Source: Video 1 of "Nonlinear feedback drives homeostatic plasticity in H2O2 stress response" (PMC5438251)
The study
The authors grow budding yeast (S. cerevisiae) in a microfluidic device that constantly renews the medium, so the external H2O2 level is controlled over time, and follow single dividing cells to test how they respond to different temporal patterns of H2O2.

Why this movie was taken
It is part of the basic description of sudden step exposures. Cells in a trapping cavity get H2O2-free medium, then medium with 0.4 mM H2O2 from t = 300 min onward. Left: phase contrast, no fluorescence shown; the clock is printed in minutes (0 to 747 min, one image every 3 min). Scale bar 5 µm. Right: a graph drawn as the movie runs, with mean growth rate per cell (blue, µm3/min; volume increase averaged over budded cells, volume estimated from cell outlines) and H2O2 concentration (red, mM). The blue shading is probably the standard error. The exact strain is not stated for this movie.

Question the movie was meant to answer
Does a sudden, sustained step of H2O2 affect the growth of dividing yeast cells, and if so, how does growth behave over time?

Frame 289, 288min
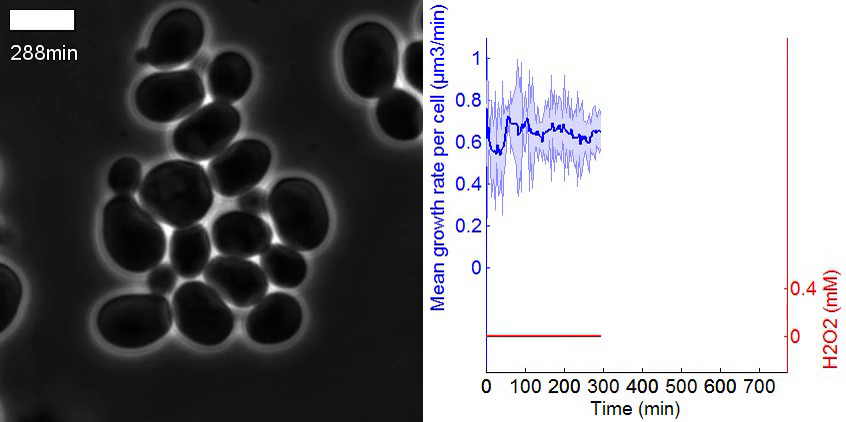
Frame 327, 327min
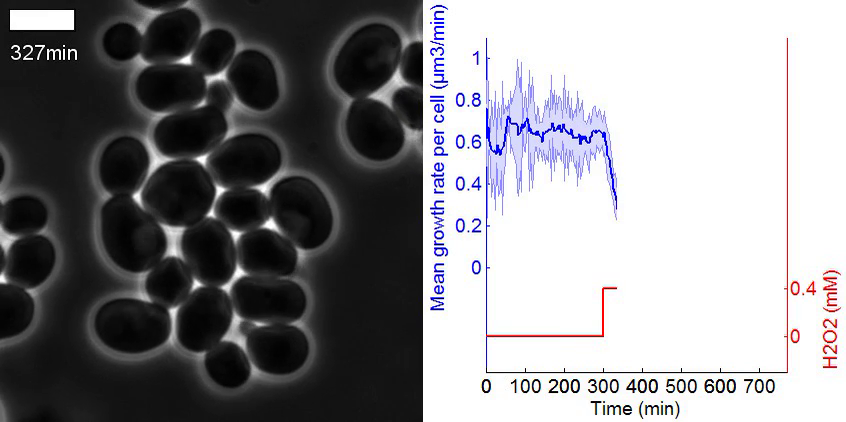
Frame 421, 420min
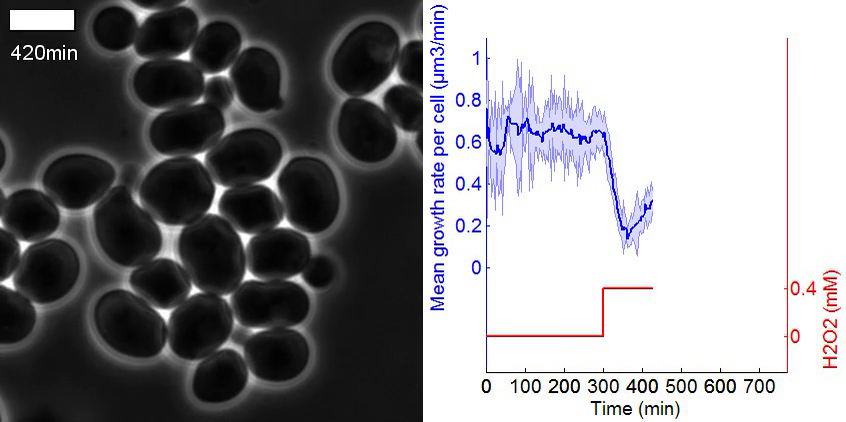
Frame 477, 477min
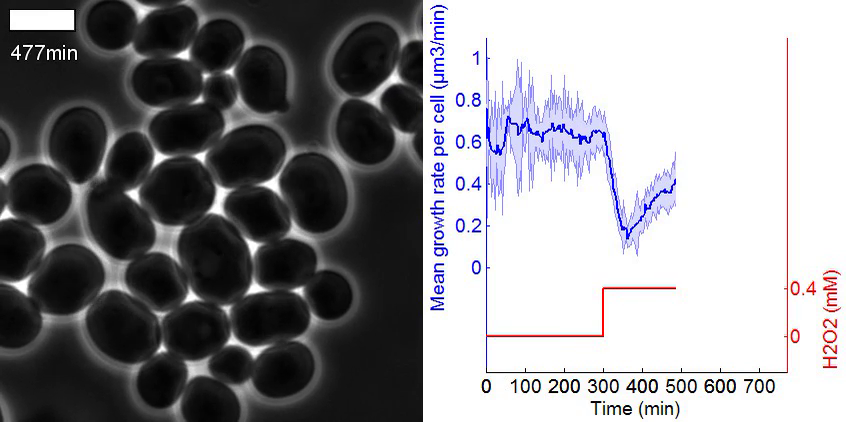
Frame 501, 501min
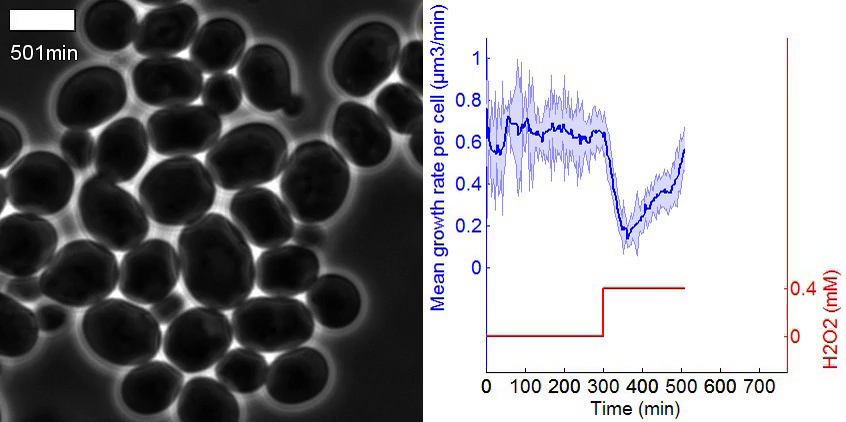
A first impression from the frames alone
Founder mother makes no visible bud after the step while its neighbours resume budding. Before the step, the notes credit this cell with a bud at about 12 min and probable buds at about 87 and 165 min. Following it by position through the sampled close-ups, I see no bud clearly its own from about 280 to 747 min. Its outline stays about 5.5 µm across from 255 to 747 min, while cells around it go through one or more rounds. The notes mark the giant daughter as delayed but do not mention this mother. It had made only a few buds here, so ordinary replicative ageing is not an obvious cause, although its age before the movie is unknown. A long or permanent arrest in one cell of an otherwise adapted lineage would be missed by an average over budded cells. Its lack of growth also contrasts with the giant cell's large growth, so arrested cells might come in two kinds.

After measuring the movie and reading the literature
Stalled mother was already carrying a giant bud
The one mother yeast cell that seemed to stop budding after peroxide was already carrying a bud, and that bud is the giant cell beside it, so the two look like one long-delayed dividing pair, an outcome the source paper already reports.

What cannot be tested comes first: this movie has no nuclear or neck marker, so neither the checkpoint nor an open bud neck can be shown here. My claim covers 1 pair of cells.

The first reader saw a founder mother that makes no bud after the peroxide step while neighbours resume, and set its lack of growth against the huge growth of the cell beside it, suggesting two kinds of arrested cell.

The flat size is real: 22.7-23.9 µm2 from 301 to 571 min, while the giant rises from 13.1 to 40.5 µm2 in the same segmentation. No new founder bud is visible between about 281 and 620 min.

The premise is wrong. A bud leaves the founder's lower tip at about 261-265 min, before the step, and that bud is the giant. The founder was not waiting to bud; it had already budded. The direction from founder to giant stays at 61-62 degrees in 14 of 14 samples from 337 to 571 min, and the two part by 579 min. In the budded phase growth goes into the bud (established knowledge), so a constant mother and a swelling bud are what one arrested pair looks like. An early division with the daughter left in contact remains possible: a dark path joins the cells even after they part, so that test is empty. 

The later claim, no bud to 747 min, is doubtful. The giant buds at 583-591 min. From about 625 min a small blurred cell appears right of the giant's neck, opposite a corner of the founder. It may be the founder's bud passing underneath, but the growth curve does not favour a hidden phase and the parent is not proven.

Other movies help in part. In Video 2, same dose, 1 pair followed keeps one undivided nucleus at the neck from 265 to 441 min while the bud swells, then has two nuclei at 461, earlier than our pair separates. In Video 4, 2 of 2 outlined prolonged-arrest mothers carry a bud at the step, but only 1 of the 2 buds becomes a giant. Video 3, where all growth stops, has none.

The paper reports this class: an extended budded period with continued growth, Ddc2 and Rnr3 signals at 0.4 mM, and a pedigree in which founder 1 and its giant bud 37 behave alike. Permanently arrested cells have bright vacuoles; this founder does not. The finding is an ordinary member of a published class, its mother and bud read as two separate cells.

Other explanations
1. Founder split from its bud early and then sat in G1 while the daughter swelled: same areas and contact; no marker excludes it. The fixed contact to 571 min and the half-sized bud at the step speak against it only weakly; Video 2, where nuclei separate by 461 min, shows earlier nuclear division is possible. About 0.1. 
2. Permanent growth arrest or death of the founder: no bright vacuole in it and its attached bud grew; about 0.03. 
3. Tracking swap: overlap 0.94-0.97 in the sampled steps from 331 to 589 min, visual continuity at 511-517; about 0.02. 
4. Small cell after 625 min is a bud of the giant or of the giant's bud: the growth curve does not decide, 7.5 µm2 about 30 min after first sight, no faster than a fresh bud, so no support for a long hidden phase; about 0.4 together. 
5. Replicative ageing: starting age unknown, not testable, not needed.

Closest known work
PMC5438251 (source, opened): same class, same constant mother with swelling bud, same late rebudding; differs only in that this pair is not annotated in Video 1. Nothing of substance is left as new. 
PMC11630823 (opened): budding yeast with one irreparable double-strand break arrest large-budded at G2/M and most resume after 12-15 h; similar arrest form, different damage, longer. 
PMC5675860 (abstract only): new growth confined to the bud. 
PMC6303054 (abstract only): bud-duration timer. 
PMC2811153 (abstract only): checkpoint adaptation and Cdc5. 
PMC7392609 (abstract only): peroxiredoxin and peroxide resistance, not this phenotype.

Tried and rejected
Dark-path test for an open neck: stays dark after separation, so it proves nothing. Backward segmentation of the small cell merged with the neck before 655 min, giving no emergence time. The line profile through the neck shows no bridge from founder to small cell. Growth rate of the pair from sphere volumes: 0.51, 0.48, 0.72 and 0.67 µm3/min for 301-361, 361-451, 451-499 and 499-589 min; an overestimate if cells are flattened, and the early values do not show the full dip of the plotted mean, so I use it only to say the pair kept growing. A first run gave no output. Neighbour tracks 'lowmid' and 'lowleft' broke after 550 min and were not used.

